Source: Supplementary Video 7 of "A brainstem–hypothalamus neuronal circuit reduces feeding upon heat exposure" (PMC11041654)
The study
Tanycytes are cells lining the wall of the third ventricle, each with a single basal process extending into the hypothalamic tissue. The authors ask whether tanycytes respond to neuronal input and whether they take part in the control of feeding after heat exposure.

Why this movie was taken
It is the recording in plain artificial cerebrospinal fluid, before picrotoxin (blocks GABA-A receptors) and tetrodotoxin (blocks voltage-gated sodium channels) were superfused; those conditions are in separate movies. Living coronal hypothalamic slice (about 250-300 µm) from an adult Rax-CreERT2::PC-G5-tdT mouse, in which tamoxifen induces the calcium indicator GCaMP5g (brighter when calcium rises) in tanycytes. Single-plane confocal imaging, 20x objective, one panel. The display is false-coloured; the colour key is not given for this file, but blue to purple to red/orange appears to run from low to high signal. Frames were taken about every 600 ms according to the paper; playback is listed as 50 fps. No clock, scale bar or structure labels are printed.

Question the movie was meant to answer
What does the GCaMP5g signal in tanycytes do over time, and where, without any drug added?

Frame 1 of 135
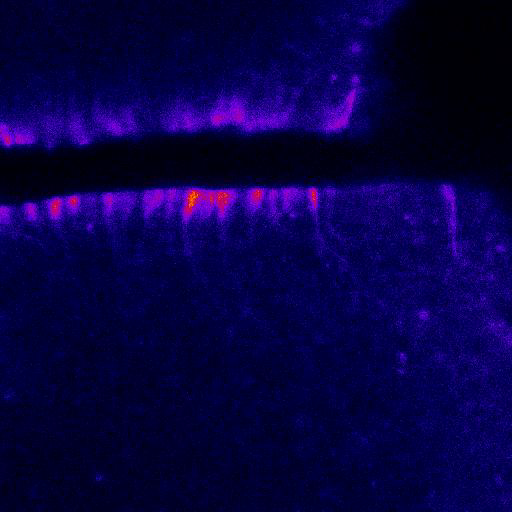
Tanycytes line both walls of the third ventricle, the dark cleft in this slice. Their somata face the cerebrospinal fluid, and each sends one basal process into the hypothalamic tissue, where tanycytes are known to contact neurons and capillaries. GCaMP5g, switched on by Cre under Rax control, labels the cell bodies as a row along each wall. Thin processes leave several of them, and one well-labelled process stands apart near the open end of the ventricle. The opposite wall looks blurred, probably because its cells lie partly outside the focal plane.

In other work, tanycyte calcium rises through entry across the membrane and release from internal stores, and the wave passes between cells as released ATP acting on P2Y1 receptors [PMC5363357]. Connexin 43 gap junctions also couple them [PMC6275304]. The recording is meant to show whether tanycytes signal on their own while neurons can still fire and release GABA. One caution is needed: the file supplied as the tetrodotoxin movie (Supplementary Video 9) holds exactly the same recording, so the drug-free condition rests on the label alone.

At the start the population is uneven: a few somata carry strong GCaMP5g signal beside much dimmer neighbours, while most visible processes are weak. The brightest cells may have raised calcium, but they may simply express more indicator or sit better in focus. Only change over time within a cell can separate these.

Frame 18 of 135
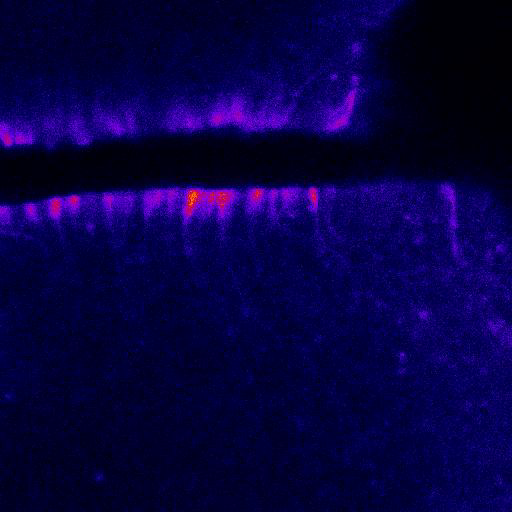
Most tanycyte somata stay quiet over this interval, about 10 s if each frame is one 600 ms acquisition, but the population is not silent. Near the start (about 2 s) one soma on the opposite wall brightens by roughly 30% and falls back over the next two frames. About 2 s later the curved labelled structure at the corner of that wall brightens by some 70% for a single frame. Both rises stay within their own site and no neighbour follows. A jump and decay in one place, with the surroundings steady, is what a brief local calcium rise would produce. In other tissue this reporter resolves calcium events longer than about 200 ms [PMC6514437], so a rise lasting only a frame or two is plausible.

Along the sharper wall the somata that carried the strongest GCaMP5g signal still carry it, only about 2% lower, and their dim neighbours stay dim. This unevenness probably reflects stable differences in indicator expression, focal position or resting calcium. The bright cells are therefore not the ones seen signalling so far.

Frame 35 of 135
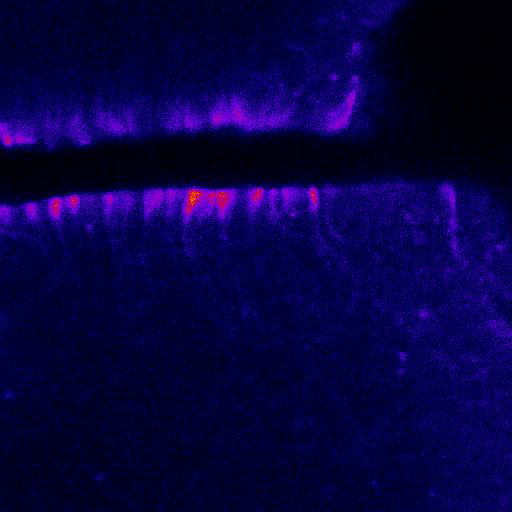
Brief, isolated calcium rises probably continue, while the bright somata of the sharper wall stay at rest for another 10 s or so. Two neighbouring sites on the opposite wall each brighten by about 30 to 40% for one frame, at roughly 11 s and 18 s. At about 19 s a small spot in the tissue beyond the isolated cell rises by about 65% and is gone in the next frame. This spot lies away from any soma in view and may be a piece of a tanycyte process, which would mean that calcium can rise there without the soma in this plane. None of these events spreads.

The steady level in the bright somata means that calcium entry and release are balanced by removal, which in most cells is done by membrane and store pumps. Sustained oscillation in them is unlikely, at least with periods of several seconds. GCaMP5G reports small changes near resting calcium poorly, and one plane captures little of the thin basal processes, where neuronal input might act first.

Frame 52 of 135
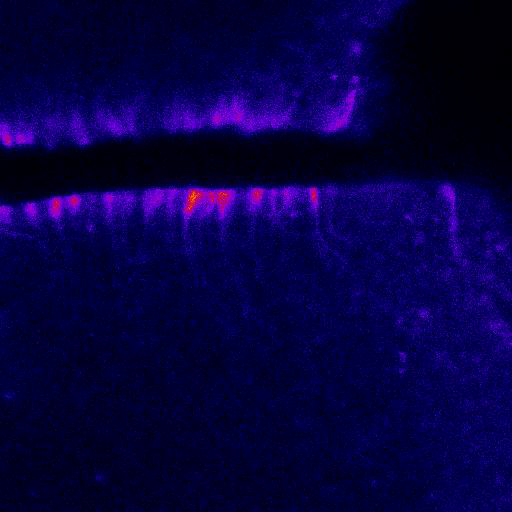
The isolated tanycyte near the open end of the ventricle produces the clearest calcium rise so far. At about 29 s the GCaMP5g signal at its ventricular end climbs by a third in one frame, doubles in the next, and is back at baseline one frame later. The rise fills a spot about as wide as a soma, so this is probably the cell's soma or apical end, and the structure is a whole tanycyte rather than just a process. The basal process keeps its level down to its bend. The calcium rise was therefore local, or faded before it could be seen further along. Slice movement was far too small to double the signal at one end of a cell whose process stayed in place and equally bright.

A site on the opposite wall brightens by about 40% at nearly the same moment. With one coincidence, shared input cannot be told from chance. The somata of the sharper wall remain at rest, and no rise passes between neighbours. If gap junctions or released ATP link these cells, neither route is carrying a visible wave here.

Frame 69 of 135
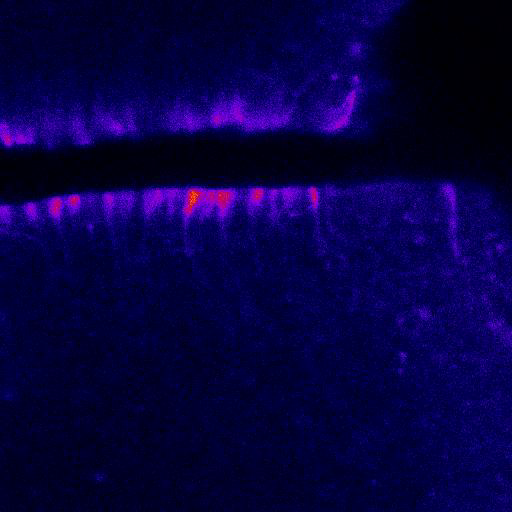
Two tanycyte sites give brief calcium rises in this interval, and one is a repeat. At about 31 s a soma-sized spot on the opposite wall, dim beforehand, nearly doubles its GCaMP5g signal, keeps about 20% of extra signal in the next frame, and returns to rest. At about 34 s the isolated cell brightens again at the same ventricular end, by about 40% for one frame, some 5 s after its first rise. Repetition at one fixed place argues against passing debris or noise and supports a cell compartment that signals more than once. Its basal process again shows nothing.

The sharper wall's somata hold their relative levels, and the signal around each active spot stays flat, so these cells act singly. If neurons here are free to fire, synaptic release could trigger such events, but spontaneous release from the tanycytes' own stores could do the same. Ongoing GABA inhibition may be holding stronger local drive back. This recording cannot separate these; a picrotoxin comparison can test the inhibition.

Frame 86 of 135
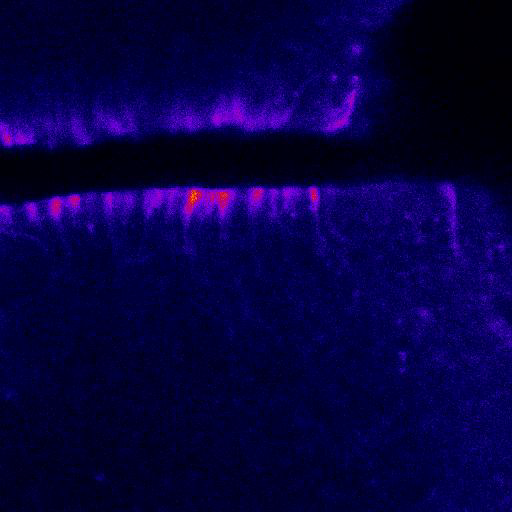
Tanycyte signalling stays sparse and local up to about 50 s. A spot in the tissue beyond the isolated cell rises by about 50% at roughly 44 s and lasts two frames, long enough to be a real, brief event in a process or small cell part. At about 47 s the isolated cell brightens at its ventricular end a third time, by about a quarter. Its three rises have become smaller each time, which could mean a store or drive running down, although three events are too few to tell. A weaker single-frame rise occurs on the opposite wall. None spreads, and the bright somata of the sharper wall show no transient.

Cells damaged by slicing often load progressively with calcium, yet no soma here brightens steadily, so the bright cells are probably not failing, although a stable high calcium level cannot be excluded. Signal has instead fallen by about 6% since the start, in somata and unlabelled-looking tissue alike. Such a uniform loss suggests bleaching rather than falling calcium, and it could hide a very slow rise of similar size.

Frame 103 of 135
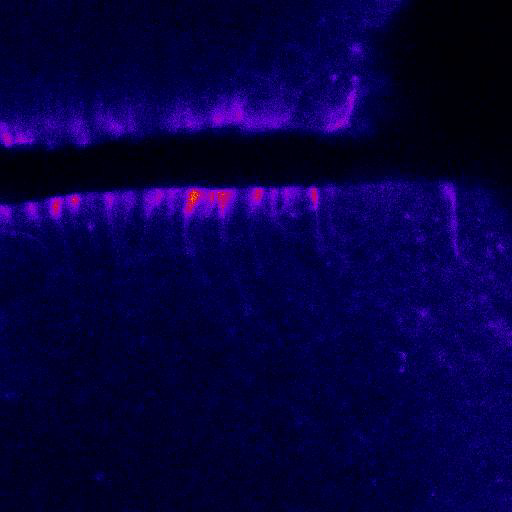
Somata on the opposite wall supply the main calcium events of this interval. At about 55 s the cell that rose in the first seconds brightens again, by about 30%. At about 61 s another soma-sized spot further along rises by about two thirds for one frame. The surroundings of each stay flat. The isolated cell is quiet.

The activity is unevenly shared. About a dozen resolved somata on the sharper wall have given no clear transient in a minute, and a rise of 30% lasting one frame should have shown in most of them. Large somatic events there probably occur less than once every few minutes per cell, if the cells act independently. The isolated cell has meanwhile risen three times. Cells may differ in receptors, in contact with active neurons or in store filling; nothing here shows which. A drug effect should therefore be judged as a change in the number and size of brief, single-cell events, because this baseline is not silent.

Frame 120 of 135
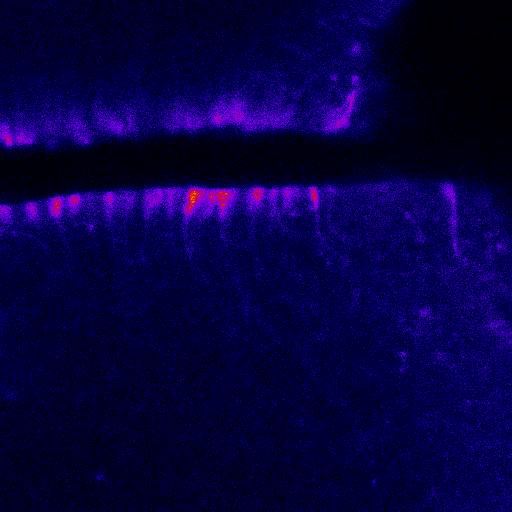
The brightest soma of the sharper wall gives that row's first clear calcium rise, at about 62 s. Its GCaMP5g signal jumps by about 18% near the ventricular face, then falls to 11% and 6% above rest over the next two frames and is gone after about 2 s. A fast rise and slower fall fit a calcium transient seen through the indicator. The deeper part of the soma, its process and the neighbouring somata do not follow. The jump is small in relative terms because this cell's resting signal is so strong, so similar events in other bright cells could pass unnoticed by eye.

At the end of the labelled row, two neighbouring basal processes curve into the tissue at a steady, faint level, with no signal moving along them. They are fixed anatomy near the detection limit.

The reporter also carries tdTomato [PMC4424843], which does not respond to calcium. Comparing the two signals could test whether bright somata simply express more reporter; that channel is not shown here. The dim stretch between this row and the isolated cell probably contains cells without induced indicator, so its silence says nothing about their calcium.

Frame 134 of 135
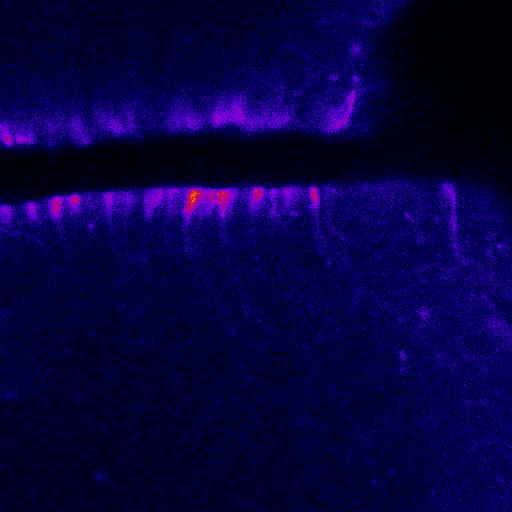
Brief local calcium rises recur at known sites before the recording ends at about 80 s. The curved structure at the corner of the opposite wall brightens again at about 72 s, by nearly half. At about 76 s the opposite-wall spot that nearly doubled at 31 s rises a second time, by about 50%, with its surroundings flat. A spot in the tissue beyond the isolated cell also rises for one frame. No event has spread to a neighbour at any time. The same sharper-wall somata carry the strongest GCaMP5g signal, about 8% weaker than at the start and almost uniformly so, as bleaching would cause.

If this is the drug-free condition, tanycytes have sparse, short, single-cell calcium events while the local circuit can still fire. If it is instead the tetrodotoxin recording that shares this file, the same events would be the part that needs no action potentials. A coronal slice also cuts most long-range axons, so input from distant neurons, including those that sense heat, is probably weak here. The movie applies no stimulus, but the events show that the indicator can report calcium in at least these cells.

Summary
Tanycytes line both walls of the third ventricle, with somata at the cerebrospinal fluid and one basal process each reaching into tissue where, from other work, they meet neurons and capillaries. Their calcium can rise through membrane entry and store release, and can spread as waves carried by released ATP [PMC5363357]. Here they give sparse, brief calcium rises, each confined to one small site and mostly lasting one or two frames (about a second or less), without any wave. The isolated cell near the open end doubles its GCaMP5g signal at its ventricular end at about 29 s, then rises again at about 34 s and 47 s by smaller amounts, while its basal process stays level. A spot on the opposite wall nearly doubles at 31 s and repeats at 76 s; another rises by two thirds at 61 s. The brightest soma of the sharper wall rises by 18% at 62 s and decays over about 2 s. Otherwise the bright somata stay steady, apart from a slow, uniform loss of about 7% that suggests bleaching.

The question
GCaMP5g is not silent. About two dozen brief rises stand out in 80 s, mainly at somata or ventricular ends on the opposite wall and in the isolated cell, with some at spots in the tissue beyond that cell. The sharper wall, which has the brightest somata, shows only one small event. There is no sustained oscillation and no spread between cells. The answer is limited by one slice, one plane, 600 ms sampling and a partly blurred wall, so small rises in thin processes would be missed. The condition is also uncertain: the file supplied as the tetrodotoxin movie (Supplementary Video 9) is the same recording, so these files cannot show whether the activity is drug-free or persists under blocked action potentials. The picrotoxin movie of the same wall shows several times more rises, some longer, though in a different focus.

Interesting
The cells that signal are mostly not the brightest. Resting brightness probably reflects reporter expression or focus more than calcium (moderately sure). The ratio of GCaMP5g to tdTomato, or lifetime imaging of a suitable calcium dye, could test this.

The rises sit at the ventricular end or soma and do not visibly run down the process. They may begin in an apical compartment, or the process may be too thin to show them (low confidence). Faster imaging along a single filled tanycyte, with and without store depletion, would separate these.

The isolated cell stands apart from the row. The gap may be chance recombination, since another Rax-CreERT2 study found no significant difference in induction between tanycyte zones in young mice [PMC3974648], or a subtype boundary (low confidence). Subtype markers with tdTomato in serial sections, across several animals, would decide.

Small sites in the tissue beyond the isolated cell flash without any soma in view. They are probably pieces of tanycyte processes or endfeet, since postnatal hypothalamic labelling with this driver was restricted to tanycytes [PMC3974648]. A z-stack with vessel and neuronal staining would show what they touch.

